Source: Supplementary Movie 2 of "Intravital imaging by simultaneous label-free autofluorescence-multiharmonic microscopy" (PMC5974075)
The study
The authors built a multiphoton microscope that excites four intrinsic signals at once with one laser band (1110 ± 30 nm, 14 mW at the sample), and tested whether it can follow cells in living tissue without any dye or genetic label.

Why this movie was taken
To film cells inside a blood vessel in surgically exposed mammary tissue of a living, anaesthetised rat with carcinogen (NMU)-induced mammary tumours. Single merged panel, no stain. Green: second harmonic (collagen fibres). Magenta: third harmonic (optical interfaces). Yellow: two-photon autofluorescence (FAD). Cyan: three-photon autofluorescence (NADH). Overlapping signals mix colours. One image every 2 s (0.5 frames per s) for about 15 min; playback 30 frames per s. No clock or scale bar is visible in the first and last frames; the typical field is 0.4 × 0.4 mm, but this movie's exact scale and depth are not stated (imaging planes were 20–200 µm deep).

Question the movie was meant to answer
What can be seen of blood cells in the vessel without labels, and how do they move relative to the vessel wall over time?

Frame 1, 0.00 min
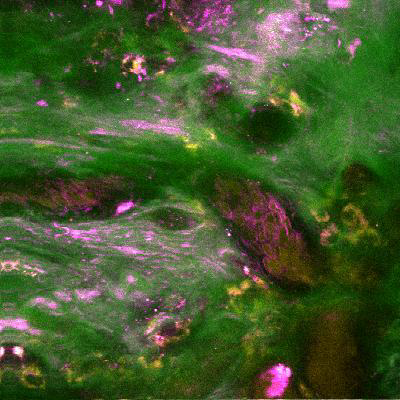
The tissue is living mammary stroma from a tumour-bearing rat, where collagen-rich matrix supports blood vessels and scattered cells. Normally, red cells fill the vessel lumen and pass quickly, while leukocytes can slow, roll and adhere to endothelium when it is activated, as in inflammation or tumours. The experiment asks whether intrinsic signals alone can separate these behaviours: red cells should show mainly by third harmonic at their surfaces, whereas metabolically active cells such as leukocytes should carry NADH and FAD autofluorescence.

In this first frame, second harmonic shows collagen filling the stroma and bending around elongated, collagen-free spaces. The widest, an oblique space near the centre, holds dense, streaky third harmonic over weak FAD-range signal, which fits a lumen packed with red cells, probably smeared by motion during the scan. A similar space to its left may be the same vessel dipping out of the optical plane, or a neighbour. Small FAD-bright cells, some ring-shaped with dark centres, sit in the stroma beside the vessel and are probably resident or infiltrating immune cells, though fibroblasts are possible. No distinct leukocyte can be identified inside the lumen yet, and one frame cannot establish whether blood is flowing, slow or stalled.

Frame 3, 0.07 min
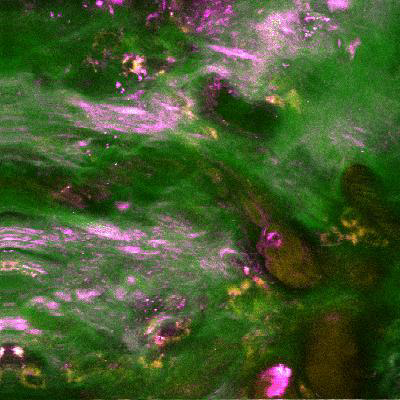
The blood column is probably moving. Over the first 2 s the third-harmonic streaks in the central lumen rearrange while its wall keeps nearly the same outline, as expected if different red cells occupy the plane at each scan. Neither speed nor direction can be read at this sampling.

By 4 s the tissue itself has shifted. The upstream-looking upper part of the vessel narrows to a thin band, the space to its left nearly disappears, and different collagen bundles come into view around both. Because the stroma changes along with the lumens, this is more likely breathing or tissue relaxation carrying another depth into focus than vessel constriction. The stroma below the vessel stays put, so the motion is local or brief within the scan.

The lumen still in focus now shows smoother FAD-range signal, and a rounded body with a third-harmonic rim has appeared against its wall. It could be a leukocyte, but a wall cell or fold brought into focus would look similar; staying in place would not by itself prove adhesion.

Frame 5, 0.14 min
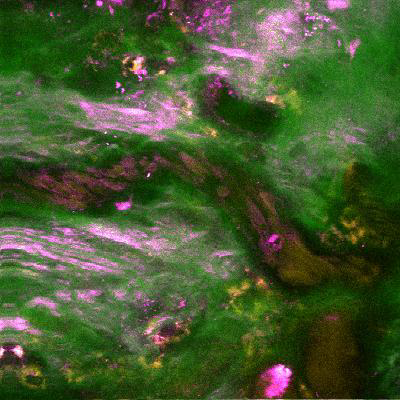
The vessel is back in the optical plane, and blood still moves through it. By 6 s the lumen reopens along its length, with the collagen around it shifting too. This quick, joint recovery supports breathing or another brief tissue movement over constriction. The left-hand space now runs into the central lumen, so the two are probably one curving vessel, which also continues beyond the bend. Calling one end "upstream" earlier was unsupported.

Between 6 and 8 s the wall holds nearly still while the third-harmonic streaks inside change pattern, as expected if new red cells enter the plane between scans. Their slant probably combines flow with scanning, so it gives no reliable direction.

The rounded body with a third-harmonic rim stays at almost the same place throughout, while the streaks beside it change. An arrested leukocyte would behave this way, but a few seconds cannot exclude an endothelial or perivascular cell, and no clear NADH signal identifies it.

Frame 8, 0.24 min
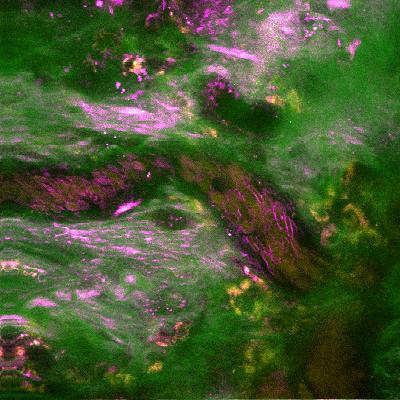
Blood keeps moving through the curving vessel while the surrounding stroma shifts, so different slices of its lumen come into focus. By 10 s the central lumen appears wider and packed with fine third-harmonic streaks, which fit crowded red cells, and their pattern changes with each scan. The widening is probably not dilation: collagen bundles beside it are replaced, and ring-shaped FAD-bright cells appear outside the opposite wall. Stroma toward the top barely moves, and by 14 s some lower collagen bundles have regained their earlier arrangement. Breathing during the scan would explain this, with each region imaged at a different phase.

The rounded body with a third-harmonic rim fades by 10 s and is gone by 12 s. It may have detached or simply left focus, so this weakens the earlier suggestion of an arrested leukocyte. Beside the left-hand segment, a compact third-harmonic body now appears spindle-shaped and then stays put; it could be a wall or perivascular cell, and the change in focus alone could account for its new shape.

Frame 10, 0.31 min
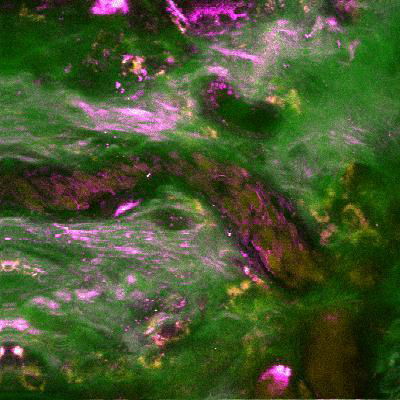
Blood keeps moving through a vessel whose wall is, for these 4 s, nearly still. The collagen beside it and the spindle-shaped third-harmonic body hold their positions, while the lumen's contents rearrange at each scan. This is cleaner evidence for flow than the earlier frames, where the tissue moved too. The lumen is now continuous around the bend, supporting the idea that both segments are one curving vessel.

Inside it, the long third-harmonic streaks give way to shorter lines bordering patches of FAD-range signal. The patches may be loose groups of red cells, perhaps slower and so less smeared, but a slightly different plane through the column would look similar. No red-cell group persists recognisably enough to track. One small, rounded gap without red cells, just past the bend, does seem to outlast single scans; it could be plasma or an unlit cell excluding red cells, and no leukocyte stands out by its own signal.

Stroma toward the top and bottom still changes plane, consistent with breathing. Below the vessel, a rounded body that already had strong third harmonic at the start dims in this displacement and then regains its bright cap. It is therefore a fixed body moving out of focus and back, not a cell arriving; its strong interface signal would fit a lipid-rich surface or a granular cell.

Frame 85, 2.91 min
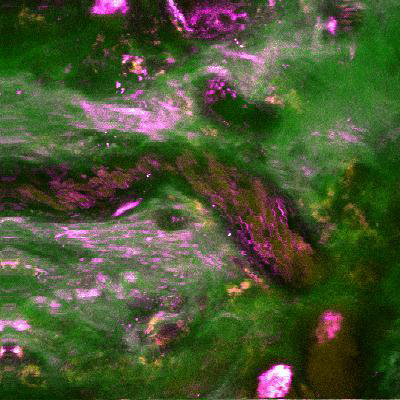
Blood still flows through the curving vessel, with no sustained dilation or constriction, but some contents of the lumen move far more slowly than the red cells. The rounded third-harmonic body of the first seconds returns to view during later breaths, about 14 µm farther along the right segment at 0.6 min if the field is 0.4 mm, then dimmer and slightly farther on near 1.4 min. A wall cell would not shift against the wall, so this is probably a slowly rolling or crawling leukocyte lying at a slightly different depth. Behind it, from about 0.25 to 1.3 min, a rounded gap free of red cells, roughly 12 µm wide, slides the same way at about 0.7 µm/s. It could be another leukocyte that gives little signal, or a pocket of plasma.

Red-cell groups still rearrange with each scan: the left segment shows oblique, scale-like patches and the right one jagged lines, though scan distortion prevents any speed estimate. The wall and the spindle-shaped body return to their places after every displacement, which strengthens the case for breathing and for a fixed wall or perivascular cell.

Below the vessel, the capped body has filled to a third-harmonic oval, and a faint spot beside it has grown into a second, granular body. Collagen near the vessel keeps the same pattern, so cells or granules gathering there is as possible as local focal drift.

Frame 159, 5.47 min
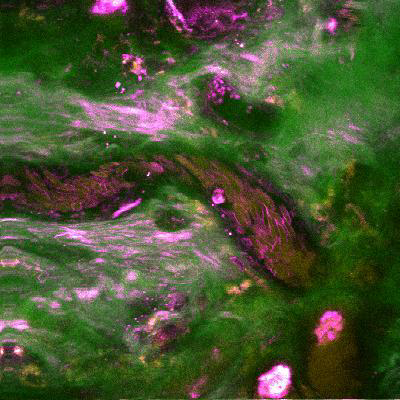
A cell, probably a leukocyte, rolls slowly along the vessel wall while red cells rearrange too fast to follow beside it. The rounded cell, with strong, mottled third harmonic, enters the left segment at about 4.05 min, passes the spindle-shaped body, rounds the inner bend and is now in the right segment. Breaths hide it briefly, but it reappears farther along the same path while collagen and spindle return to their places, so this is real movement. If the field is 0.4 mm, it is about 15 µm wide and has covered some 210 µm in 85 s, a mean near 2.5 µm/s. Its pace is uneven: about 2.4 µm/s at first, below 1 µm/s beside the spindle, nearly 6 µm/s around the bend, then about 2.7 µm/s. Such stop-and-go motion fits bonds forming and breaking under flow. In mouse mesenteric venules activated with LPS, leukocytes roll at about 7 µm/s, against about 60 µm/s unstimulated (PMC3919751), so this is slow rolling on probably activated endothelium. Selectin bonds are the likely mechanism, though neither they nor rotation is visible. No distinct NADH signal confirms its identity.

Its path gives the flow direction, from left to right segment. A red-cell-free gap near the bend creeps the same way at only about 0.5 µm/s and is overtaken; it may be plasma or another leukocyte mostly out of the plane. Vessel calibre is unchanged.

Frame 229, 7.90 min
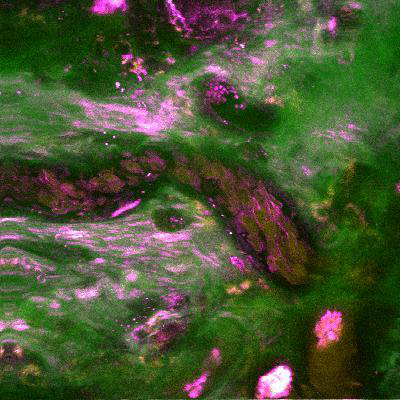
Blood still flows through a vessel of unchanged calibre, and the rolling cell has left view. It kept to the inner side of the right segment after 5.47 min, slowing from about 1.7 to 0.9 µm/s. Near 6.2 min it was still bright during a breath, when a different depth was in focus; it was lost by about 6.3 min. It had slowed near where the first rounded body was seen, so this stretch may be stickier or have lower shear, but whether the cell stopped, rolled deeper or detached cannot be told. A mottled third-harmonic body farther along that side brightens steadily, but a fainter structure already occupied that spot and it stays put. It is probably a wall or perivascular cell better focused rather than the same cell arrested.

In the left segment, red cells form rounded clumps with dark plasma between them, rearranged at every scan. If the field is 0.4 mm, clumps near 20 µm exceed a single rat red cell, so these are probably loose aggregates in low-shear, venule-like flow. Two red-cell-free gaps do persist from scan to scan: one just past the bend advances at about 0.6 µm/s, another in the left segment at about 1.4 µm/s. They may mark leukocytes just outside the plane.

The tissue displacement passes from upper stroma through the vessel to lower stroma over about 20 s, then resets. This is probably breathing sampled by the scans, not a travelling contraction.

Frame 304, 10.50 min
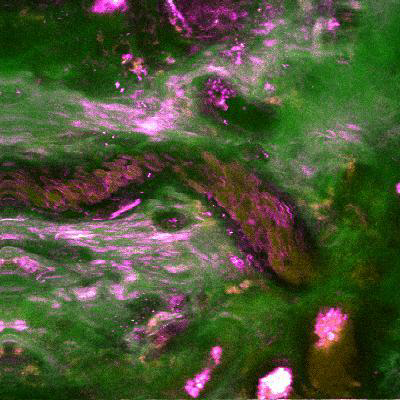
The vessel keeps carrying blood at unchanged calibre, with no sign of constriction or stasis. In the left segment, the large rounded red-cell clumps have given way to smaller, scale-like groups that still rearrange at every scan, probably because aggregates form and break up continuously in low-shear flow; a different plane through the column could contribute. Plasma still separates the column from the inner wall beside the spindle-shaped body. No bright cell travels along it as at 5.47 min, but a large gap free of red cells does: between about 8.4 and 9.3 min it slides along the left segment at about 1.1 µm/s if the field is 0.4 mm, reaching some 35 µm in length beside the spindle, and then moves around the bend. Because red cells stream past it, something slow must hold that space, perhaps one or more leukocytes just outside the optical plane, although a plasma pocket is possible. The mottled third-harmonic body beside the right segment has not moved in 2.6 min, which strengthens the case for a wall or perivascular cell.

Above the vessel, a cluster of third-harmonic granules in a collagen-free space has rearranged. Its outlying granules are gone, and it now holds a compact ball with a bright lower lobe that persists across successive breaths. This is possibly a lipid-laden macrophage or another granular cell reshaping slowly, though focal drift could also explain it.

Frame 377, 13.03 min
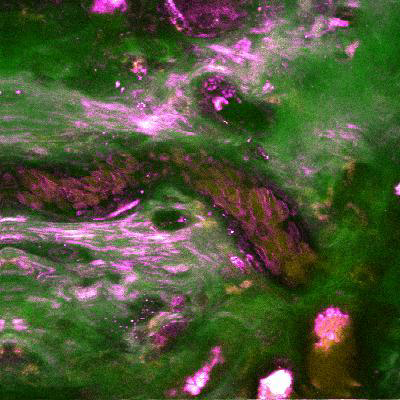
Blood keeps flowing through a vessel whose calibre and course are unchanged, so this is steady perfusion with no sign of stasis or leukocyte build-up. The red-cell column switches between long third-harmonic streaks and blunt, outlined patches from one 2 s scan to the next. The earlier change from large clumps to smaller groups therefore should not be read as a trend in aggregation. A plasma layer still separates the column from the inner wall, and tiny third-harmonic points there hold their places from 10.50 min while red cells change beside them. They probably belong to the endothelium or are attached to it. No cell rolls along the inner wall in the last 20 s.

Above the vessel, the lower lobe of the granular body is brighter by about 12.4 min and persists through different breathing phases, even when the other granules drop out of focus. This favours granules shifting within or beside a living cell, possibly a macrophage. However, extra third-harmonic strands in the upper stroma, a slowly changing collagen pattern there and a less granular oval space below the bend suggest slow focal drift too.

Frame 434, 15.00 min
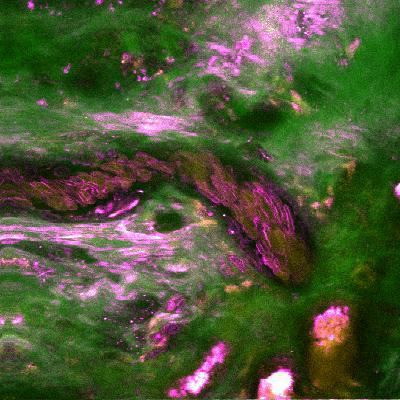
The vessel ends the 15 min still perfused, its calibre unchanged: red cells rearrange within the column at every scan while the inner wall and spindle-shaped body hold position. A second kind of slow cell appears this time at the outer wall. Between about 13.4 and 13.8 min a ring-shaped third-harmonic outline with a dark centre shifts along that side of the right segment by roughly 35 µm, near 1.7 µm/s if the field is 0.4 mm, while red cells stream past. It is probably another rolling leukocyte with few bright granules, though its changing outline makes the match between scans less certain than for the earlier cell. During one late breath, weak FAD-range signal extends past the lower end of the right segment, so the lumen probably continues there at another depth rather than ending.

In the plasma layer beside the spindle, mottled third-harmonic material becomes distinct from about 13.7 min and brightens to the end without moving on. It could be a slowed or adherent leukocyte or platelets, but the surrounding collagen is also changing slowly, so a wall cell in better focus is equally possible.

The granular body keeps its bright lower lobe through most of the last breath, then nearly vanishes as the surrounding stroma shifts, so it has left focus, not moved away. Overall, intrinsic signals reveal red-cell flow and slow leukocyte-like cells at the wall, but no clear NADH signal to confirm their identity.

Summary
Tumour-associated mammary stroma, rich in collagen, surrounds a curving, probably venule-like vessel that stays perfused for 15 min without sustained dilation, constriction or stasis. Second harmonic outlines the wall as a collagen-free border. Third harmonic marks blood-cell surfaces over weak FAD-range signal. Red cells rearrange at every 2 s scan, most convincingly around 0.31 min, when the wall is nearly still. They appear as streaks, clumps (7.90 min) or scale-like patches (10.50 min). This probably reflects loose, changing groups in slow flow, but scan distortion contributes. A plasma gap separates the column from the inner wall.

From about 4.05 to 6.3 min, one rounded, granular cell rolls slowly along that wall from the left segment, around the bend and down the right one. Dimmer rounded bodies and gaps free of red cells creep the same way at other times. Brief, repeated and reversible displacements, probably breathing, carry tissue in and out of focus throughout. Below the vessel, third-harmonic-rich bodies grow, and a cell or debris at the inner wall becomes distinct from about 13.7 min.

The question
The movie answers it well for one cell. Without labels, it separates a moving red-cell column from plasma and a comparatively stationary wall. It also resolves a single cell, about 15 µm wide if the field is 0.4 mm, followed for some 270 µm over 2.2 min. Its mean speed is near 2 µm/s but uneven: under 1 µm/s beside the spindle, nearly 6 µm/s around the bend, and slowing again before it is lost. That fits slow rolling, and the authors' movie caption calls it a slowly rolling neutrophil; in LPS-activated mouse venules leukocytes roll at about 7 µm/s (PMC3919751). Red cells beside it change too much between scans to follow, so they are probably faster. Bodies that stay beside the wall (the spindle, and the mottled body by the right segment) are more likely wall cells than arrested leukocytes. No clear NADH signal confirms leukocyte identity, and no firm adhesion or exit from the vessel is established.

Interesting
Slow traffic is commoner than one cell. The rounded body of the first seconds moves about 14 µm in 30 s, red-cell-free gaps advance at roughly 0.5–1.4 µm/s (0.25–1.3, 4.2–8.5 and 8.4–10.5 min), and a ring-shaped cell shifts along the outer wall near 13.6 min. All go from left to right segment. Leukocytes with few bright granules, or lying just outside the plane, are likely; plasma pockets are possible. I am confident of the motion, less of the cause. Labelled leukocytes and plasma with fast z-stacks would test it.

Third-harmonic bodies below the vessel enlarge. One is bright from the start and fills by about 2 min; a second grows from a faint spot in the first minute and gains FAD-range signal from about 8 min; a third appears near 5 min and lengthens into a rod. Collagen beside the vessel changes little until about 10 min, so general focal drift does not easily explain the early growth, though local drift might. Gathering granular leukocytes, lipid changes or a response to exposure remain possible; another movie of the study shows third-harmonic-rich cells clustering beside vessels over 70 min. Repeated z-stacks, leukocyte and lipid labels and a low-exposure control would separate these. Confidence in a biological change is moderate to low.

The displacement rhythm changes, from about 21 s to 12 s apart. Only one displaced band crosses each scan, so this is probably breathing at close to one breath per scan, and a shift of about 2 breaths per minute could suffice, perhaps from changing anaesthesia. I am confident of the rhythm change, less of its cause. Respiratory recording would test it.

Mottled material collects beside the spindle-shaped body after about 13.7 min. It could be an adhering leukocyte, platelets or a refocused wall cell, since focus is drifting by then. Confidence is low. Longer z-stacks with leukocyte and platelet labels, then selectin or integrin blockade, would test this.

